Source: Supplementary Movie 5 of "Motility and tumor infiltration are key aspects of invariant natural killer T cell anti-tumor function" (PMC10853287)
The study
The authors use two-photon intravital imaging in living, anaesthetised mice to follow iNKT cells, T cells that recognise lipid antigens presented by CD1d, in tumours grown under the skin of the back, and test which cells and molecules affect their behaviour there.

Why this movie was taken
It compares tumours in two host genotypes. Left panel: Lyz2cre Cd1d1fl/fl mouse, in which CD1d is deleted in macrophages but not in dendritic cells. Right panel: Cd1d1fl/fl control mouse. Red is mCherry in MC38 tumour cells; green is GFP in expanded iNKT cells injected next to the tumour on day 8. Macrophages and dendritic cells are not labelled. Imaging was through a dorsal window chamber fitted on day 10, in fields about 50-150 µm from the tumour edge. The printed clock (h:mm:ss) runs from 0 to 19 min 5 s over 300 frames, about 3.8 s apart on average (methods state 2.5 s). Scale bar 20 µm.

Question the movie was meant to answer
Does CD1d on macrophages affect how transferred iNKT cells move inside the tumour?

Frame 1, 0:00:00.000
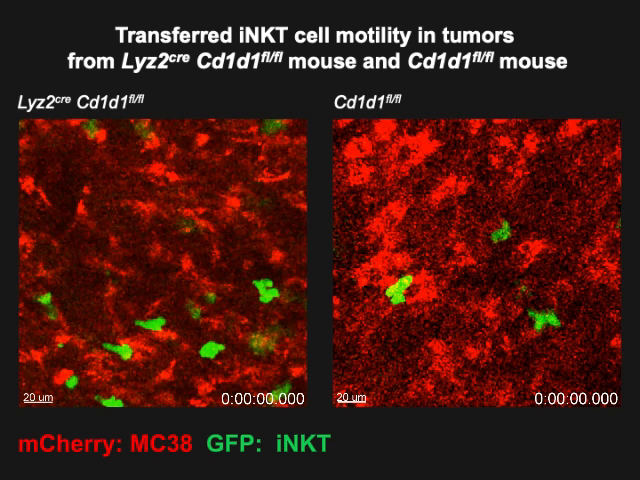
Transferred iNKT cells have already entered both MC38 tumours and lie among tumour cells and unlabelled host stroma, including macrophages and dendritic cells. Their semi-invariant T-cell receptor recognises lipids held by CD1d. In T cells generally, strong receptor engagement raises calcium, strengthens integrin adhesion and slows or stops the cell; in the liver, iNKT cells stop crawling after a strong CD1d-binding lipid is given (PMC7527534). Unengaged cells can keep crawling by actin-driven protrusion at the front and myosin contraction at the rear. Removing CD1d from macrophages therefore tests whether these hosts supply a signal that holds iNKT cells in place. If they do, the cells in the knockout host should roam more freely, although dendritic-cell CD1d remains and chemokines, adhesion or matrix could also set their speed.

At time zero, several GFP-bearing cells in the knockout host are drawn out with a narrow extension at one end, a polarised shape suggesting crawling, and one has two lobes joined by a dim waist; others are compact or lobed, and dimmer ones probably lie out of the focal plane. In the control, the three clear cells are irregular, with short blunt projections, and one lies against or over mCherry-positive tumour cells. Shape alone cannot show who is moving or arrested, and the larger number of cells in the knockout field could simply reflect local seeding.

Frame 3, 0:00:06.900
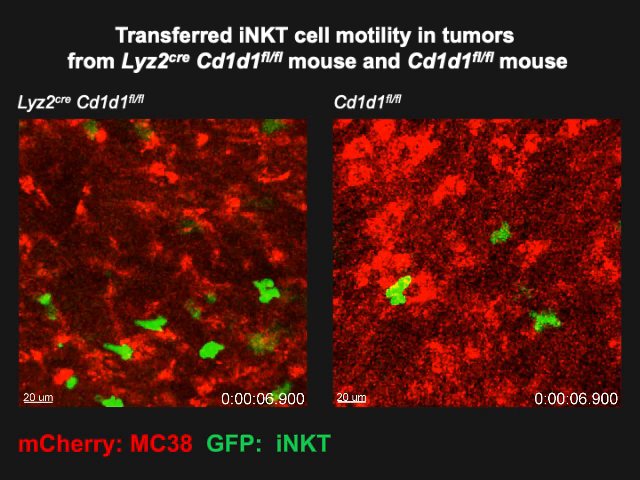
The iNKT cells hold their positions and outlines in both tumours over these seven seconds, which is too short to tell crawling from arrest. T cells in tissue commonly crawl at several micrometres per minute, so even an active cell would advance only about a micrometre here, a small fraction of its length. The drawn-out cells in the knockout host keep their narrow extensions, and the control cell lying against mCherry-positive tumour cells stays there. Neither host yet shows whether macrophage CD1d restrains movement.

Fine ruffling at the edges of the control cells is no larger than the noise between scans, and the broad brightening of mCherry there is too fast and uniform to be new protein, so it reflects detection.

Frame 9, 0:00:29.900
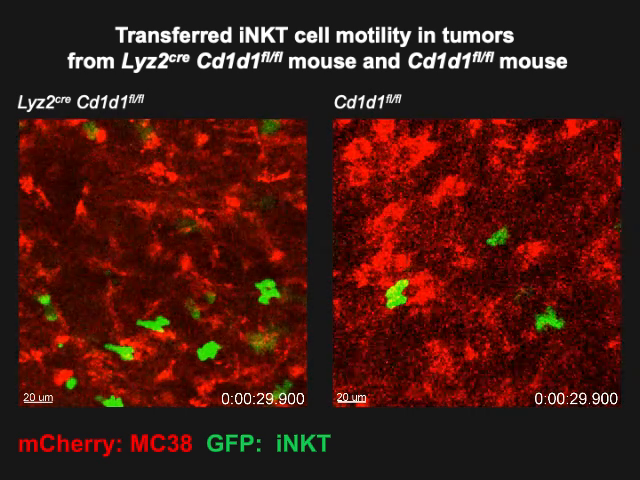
The first measurable displacement comes from iNKT cells in the control tumour, which retains macrophage CD1d. All three of its clear cells, including the one against tumour cells, have shifted about 2-2.5 µm in 23 seconds, or 5-6 µm/min. They do not all go the same way, and neighbouring mCherry-positive tumour cells move by less than about 0.5 µm, so tissue drift cannot explain it. The lower-right cell loses the thin projection on its trailing side as its body advances, consistent with myosin-driven retraction coupled to actin protrusion at the front. The cell against tumour cells draws in one end as it shifts.

In the knockout tumour, most bright cells remodel their edges nearly in place, moving about 0.3-1.5 µm: one compact cell grows a blunt bump and the lobed cell reshapes its arms, so their actin is active. The two-lobed cell starts to differ, its GFP dimming in one lobe and rising in the other, as if the cell body were passing through the narrow waist.

This early contrast does not favour the idea that macrophage CD1d simply holds iNKT cells in place. Perhaps brief, weak CD1d contacts can instead support motility, but so few cells over so short a time could equally be in different phases of stop-and-go crawling.

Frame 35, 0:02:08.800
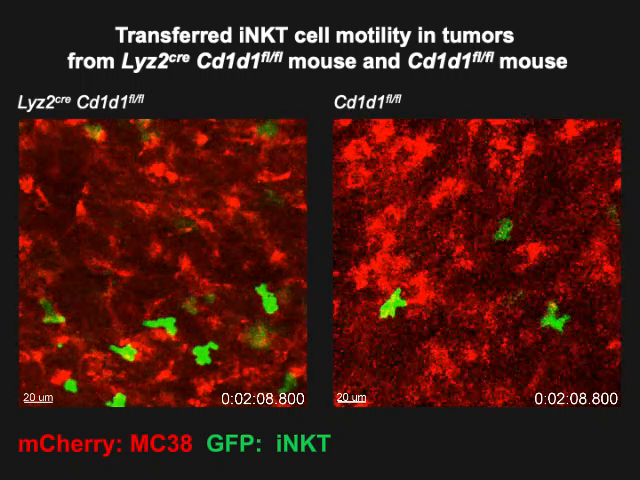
INKT cells are now crawling in both tumours, so the contrast in my last note, with travel mainly where macrophages keep CD1d, has not held up. In the control, the cell against mCherry-positive tumour cells pushes a tapered front away from them and has shifted about 7-8 µm in 99 seconds. The upper cell moves about 7 µm and the lower-right cell about 5 µm, while surrounding tumour cells stay put.

In the knockout tumour, the two-lobed cell shifts most of its GFP through its dim waist into the far lobe, carrying its centre about 8 µm, probably by pushing its body through a tight gap that dips out of the focal plane. A dim cell covers about 7 µm, and other bright cells advance roughly 2-6 µm. The lobed cell stretches into a waisted body, while the compact cell puts out several arms and gains only about 3 µm.

These speeds, a few micrometres per minute, and repeated arm changes suggest that actin protrusions probe several routes before one wins. Cells lacking contact with macrophage CD1d can therefore still crawl, and ranges overlap between hosts, so no genotype effect is clear yet.

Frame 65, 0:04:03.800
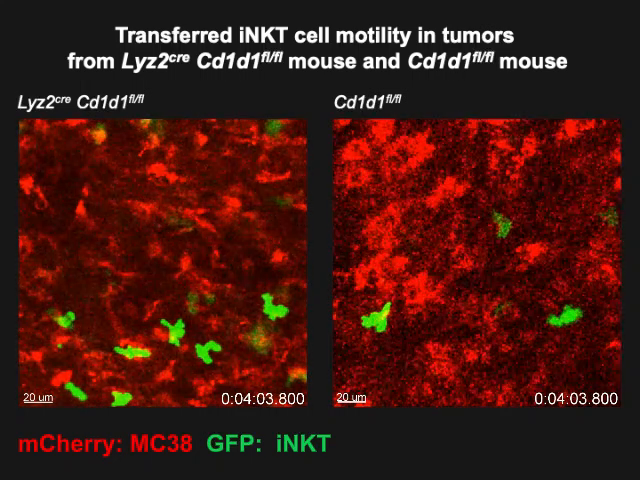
INKT cells keep crawling in both tumours, and the cells within each host now differ more than the hosts do. In the control, the cell leaving the mCherry-positive tumour cells advances steadily, about 14 µm in 115 seconds, carrying a tapered tail at its rear. The lower-right cell stays three-armed for the first minute, then withdraws one arm, becomes a single elongated body and moves about 8 µm: one axis has won, probably as actin growth concentrates in one front and myosin contraction collapses the rival. The upper cell bends but gains only about 4 µm in the plane.

In the knockout, several cells cover about 5-9 µm. The two-lobed cell finishes drawing its old lobe in and gathers at the far end, about 18 µm from where it was centred at the start, which means its whole body moved rather than merely stretching. Two lower cells lengthen, the waisted cell spreads into a branched shape as it moves, and its many-armed neighbour becomes U-shaped with little travel. At the field edge another knockout cell has mostly slipped out of view. Static tumour cells argue against drift.

Macrophage CD1d has clearly not arrested the control cells, nor has its loss stopped the knockout ones, but so few cells cannot reveal whether it alters their average speed.

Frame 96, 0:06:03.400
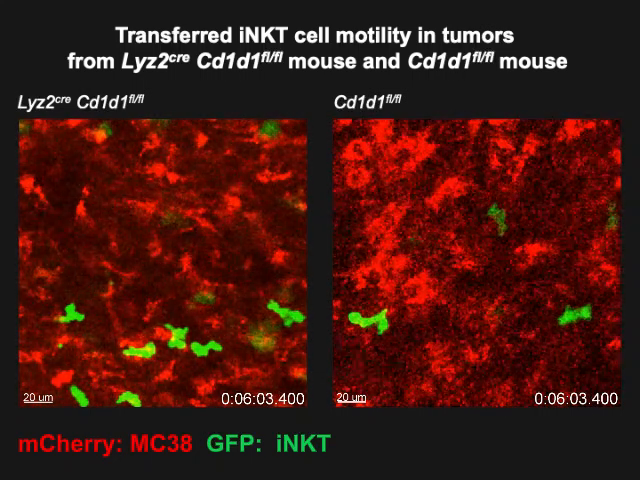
INKT cells keep crawling in both tumours, and the control cells show front and rear working either together or apart. The cell that left the mCherry-positive tumour cells pushes its front about 9 µm further, but its forked rear, where the tapered tail shortens early, then barely advances. It therefore stretches into a waisted body, and its midpoint gains only about 6 µm, slower than before. The rear is probably held by adhesion or caught in a tight gap, with myosin contraction not yet freeing it. The lower-right cell, by contrast, moves both ends about 7 µm and keeps its length. The upper cell arches and shifts about 5 µm.

In the knockout, the right-hand cell goes from lobed to elongated and travels about 9 µm, the farthest there. The U-shaped cell opens out with little net travel, while others cover about 4-6 µm. A cell lacking contact with macrophage CD1d can thus polarise and match control speeds, so a genotype effect remains unresolved.

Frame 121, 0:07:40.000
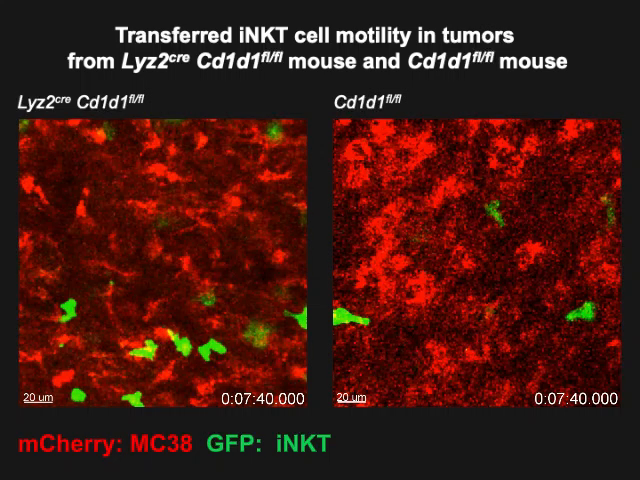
The fastest iNKT cell in the control tumour frees its rear. By about 6:33 it withdraws one arm of its fork, the rest gathers into a single tapered tail, and the rear then advances about 12 µm in 97 seconds as the front crosses the field edge. This supports the earlier idea of a rear held back temporarily, with myosin contraction probably overcoming adhesion or pulling it through a gap.

The knockout's right-hand cell does much the same, bringing its rear forward about 12 µm while leaving the field. Fast crawling therefore does not require macrophage CD1d, and the two fastest visible cells are closely matched.

Slower cells keep reorganising their axes. The control's upper cell spreads into lobes and narrows again, gaining about 5 µm. In the knockout, one lower cell shortens from a rod to a compact body with almost no travel, perhaps pausing or turning out of plane; another opens into a V. Pauses and runs coexist, leaving any average genotype effect unresolved.

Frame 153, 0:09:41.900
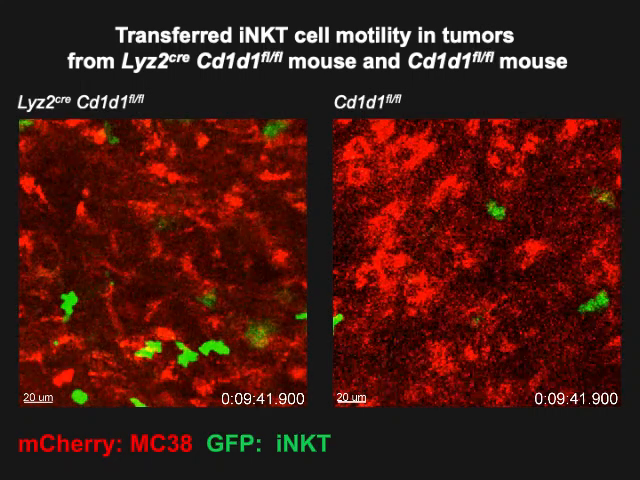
The iNKT cells now split more clearly into travellers and cells remodelling in place, and the control tumour keeps the steadiest travellers. Its fastest cell draws its tapered tail forward about 18 µm in 122 seconds, nearly leaving the field, while the lower-right cell glides about 8-10 µm as an elongated body, so its front and rear stay coupled. The upper cell instead shortens from a bent rod to a compact body with almost no travel, probably losing polarity during a pause, although tilting out of plane could look similar.

In the knockout, the V-shaped cell swings into a single elongated axis without much net movement, and one neighbour advances about 8 µm. The rounded lower cell stays nearly fixed, and the tail of the cell leaving at the edge creeps forward more slowly than before. Losing macrophage CD1d has not freed these cells; perhaps it reduces persistent travel, but dendritic-cell CD1d, local matrix or chance pausing could also explain this small sample.

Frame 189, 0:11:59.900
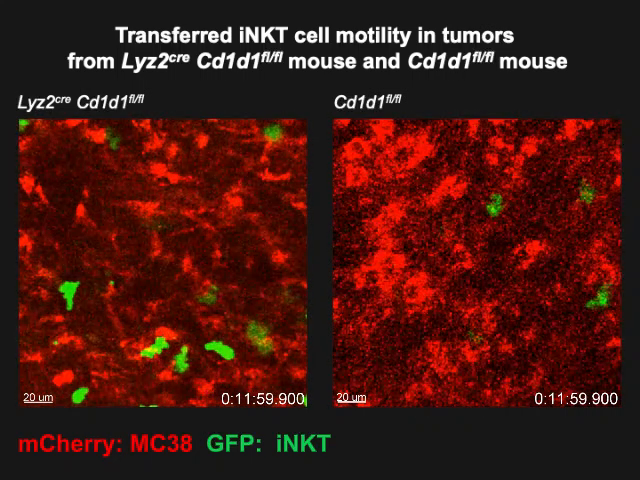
The control iNKT cells swap roles, so being a traveller or a pauser looks like a passing state rather than a fixed cell type. The lower-right cell, which had been gliding steadily, now gains only about 4-5 µm in 138 seconds as its long body folds into a bent wedge, probably because its front and rear lose their alignment. A dimmer cell near the right edge moves about 12-13 µm further into the field, and a fainter one lower down, probably partly out of the focal plane, turns and covers about 10 µm. The upper cell lengthens, then shortens again with little travel, so that attempt at polarity fails. The former fastest cell has left the field.

In the knockout, the left cell turns from lobed to broad-fronted with a narrow tail and advances about 8 µm, a sign of regained polarity. The lower cells mostly reshape, gaining about 4-5 µm, and the rounded one lengthens almost in place. The knockout cells still polarise but make shorter runs than the control's two travellers, which fits reduced persistence without proving it, since the control's other two cells are slow as well and the knockout's fastest cells have already left view.

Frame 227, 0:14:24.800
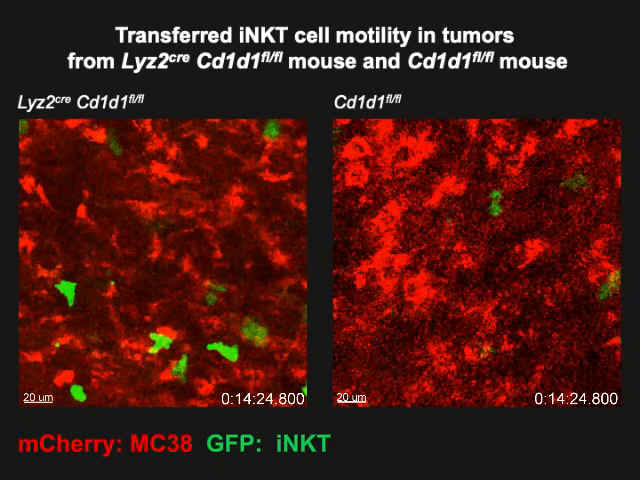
INKT cells in the control tumour keep or resume travelling, while those in the knockout mostly spend their protrusions in place. The control's lower-right cell withdraws its trailing arm within the first minute, then advances about 11 µm toward and partly past the field edge; its folding last time was probably a turn. The dim upper-right cell continues about 10 µm, and the faint lower cell covers about 12-13 µm alongside mCherry-positive tumour cells, about 5 µm/min and as fast as the others. Only the upper cell stays, sprouting two arms and then becoming a two-lobed body.

In the knockout, the left cell splits its broad front into competing arms and retracts one, moving only 1-2 µm, so the polarity I called regained was not sustained. The lower cells branch or stretch but gain about 5 µm or less, and the rounded one stays nearly fixed.

Actin is therefore active in both hosts, but the control cells in view convert it into travel better. Macrophage CD1d may promote motility through brief contacts, though differences in matrix or chemokines could do the same, and few cells are sampled.

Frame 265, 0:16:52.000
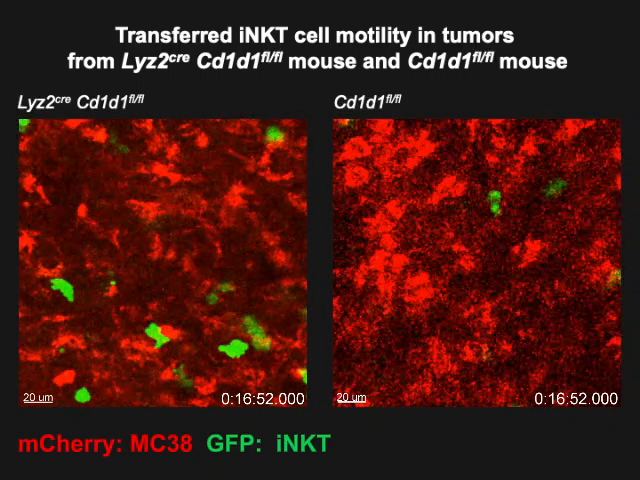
Two control iNKT cells now show opposite behaviours in a tumour where macrophages keep CD1d. The dim upper-right cell advances about 13 µm in 147 seconds at a steady pace, rounding and lengthening without losing direction, so its front and rear remain coupled. The upper cell goes from two-lobed to compact and back with almost no net travel. Its roughly nine-minute stall weakens my view that such pauses are brief; it may be held by an antigen-presenting cell or trapped in matrix. The lower-right cell continues out of the field, while the faint lower one stops and dims.

In the knockout, two bright lower cells gain about 6 µm, slightly more than before, and the rounded one about 3 µm. The left cell narrows, then bends into an arch, moving only 3-4 µm. They are slow rather than arrested. Longer persistent runs in the control still fit support from macrophage CD1d, but now rest largely on one cell.

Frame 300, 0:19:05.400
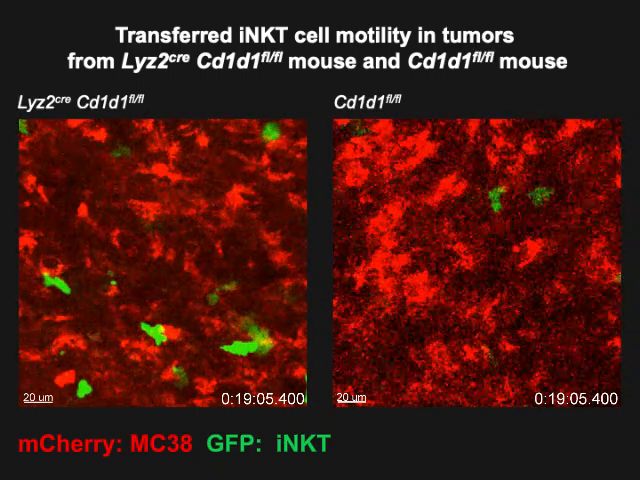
The dim control iNKT cell remains the only persistent traveller, advancing about 11-12 µm in 133 seconds toward the stalled upper cell. It narrows and then broadens without losing direction, so its front and rear stay coupled. The upper cell keeps reshaping its upper lobes but shifts only about 2-3 µm; in more than eleven minutes it has gained only about 8 µm, yet its actin is still active, so it is held or unpolarised rather than inert.

In the knockout, cells polarise without travelling far. The left cell straightens from an arch into a rod and gains about 5 µm, the rounded one stretches and shortens again while shifting about 4-5 µm, and the lower-right cell lengthens toward a dim neighbour with its rear nearly in place.

Loss of macrophage CD1d thus leaves shape change intact and, late in the movie, goes with shorter runs. Macrophage CD1d may support sustained motility, perhaps through brief activating contacts or signals from macrophages. That stays tentative: several knockout cells ran at control-like speed early and most then left view, the control's stalled cell has been slower than most of the knockout cells that remain, the sample is small, and these unlabelled macrophages show no contacts directly.

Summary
GFP-bearing iNKT cells crawl through both tumours by extending competing protrusions, committing to one front and pulling the rear after it, probably through actin growth and myosin contraction. mCherry-positive tumour cells hold position to within about 1.5 µm, so the travel is not tissue drift. Over 0:00-7:40 the hosts overlap. The fastest control cell goes about 40 µm and starts leaving after freeing its stretched rear; a knockout cell exits similarly after about 30 µm, a dim one crosses about 28 µm to the edge, a third slips out by about 4:00, and a two-lobed one moves its body about 18 µm through a dim waist by 4:04. By 12:00 the control's lower-right cell has covered about 40 µm, while its upper cell has nearly stalled. A faint control cell travels about 48 µm before stopping near 14:25, and a dim one about 30 µm from 12:00 to 19:05. Bright knockout cells that stay in view mostly branch, bend and lengthen, with net shifts of about 8-26 µm; one goes roughly 40 µm, slowly. Cells thus switch between runs and reshaping in place, and late runs are seen only in the control.

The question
Partly. The movie is consistent with macrophage CD1d supporting sustained iNKT travel: over 9:42-19:05 three control cells run at about 3.5-4.5 µm/min net while moving and in view, whereas knockout cells still in view make about 0.6-1.8 µm/min. But before 7:40 several knockout cells reach about 3-4.5 µm/min, against 2-5 in the control, and most of these leave, so the late knockout sample is biased toward slow cells. The control's upper cell, at about 0.9 µm/min late on, is as slow as they are. In another movie from this study, two bright iNKT cells inside an MC38 tumour of a wild-type host also net only about 1.1-1.2 µm/min, so fields differ greatly even with CD1d intact. The result argues against macrophage CD1d simply holding cells in place. One field per genotype, few cells and unlabelled macrophages leave mechanism and average effect open. Lyz2-driven deletion can also be incomplete in recruited macrophages (PMC4161449), so CD1d loss in these tumours' macrophages needs checking.

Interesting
1. The control's fastest cell stretches with its rear lagging, then frees it (about 4:00-7:40). The rear may be adhesion-bound or caught in a gap; in cultured T cells, blocking myosin hampers rear detachment (PMC4136924). The stretch is clear, the cause a guess. Integrin or ROCK inhibition with labelled collagen could separate them.

2. A diffuse knockout object carrying both GFP and mCherry signal shifts by less than about 10 µm, but its GFP slowly brightens and changes from round to elongated while the mCherry pattern beneath hardly changes. An iNKT cell moving into focus over tumour cells fits best; a phagocyte with engulfed material or autofluorescence remains possible. The formerly compact iNKT cell lengthens to overlap it by 19:05, but contact is not shown. Depth stacks, spectral imaging and labelled macrophages and dendritic cells would help.

3. mCherry-positive cells form larger clumps in the control and thinner streaks in the knockout. Tissue architecture, rather than CD1d, might then shape motility. The difference is visible but may reflect field choice or detection. Matching fields for matrix and tumour density, or acutely blocking CD1d in control tumours, would test this.

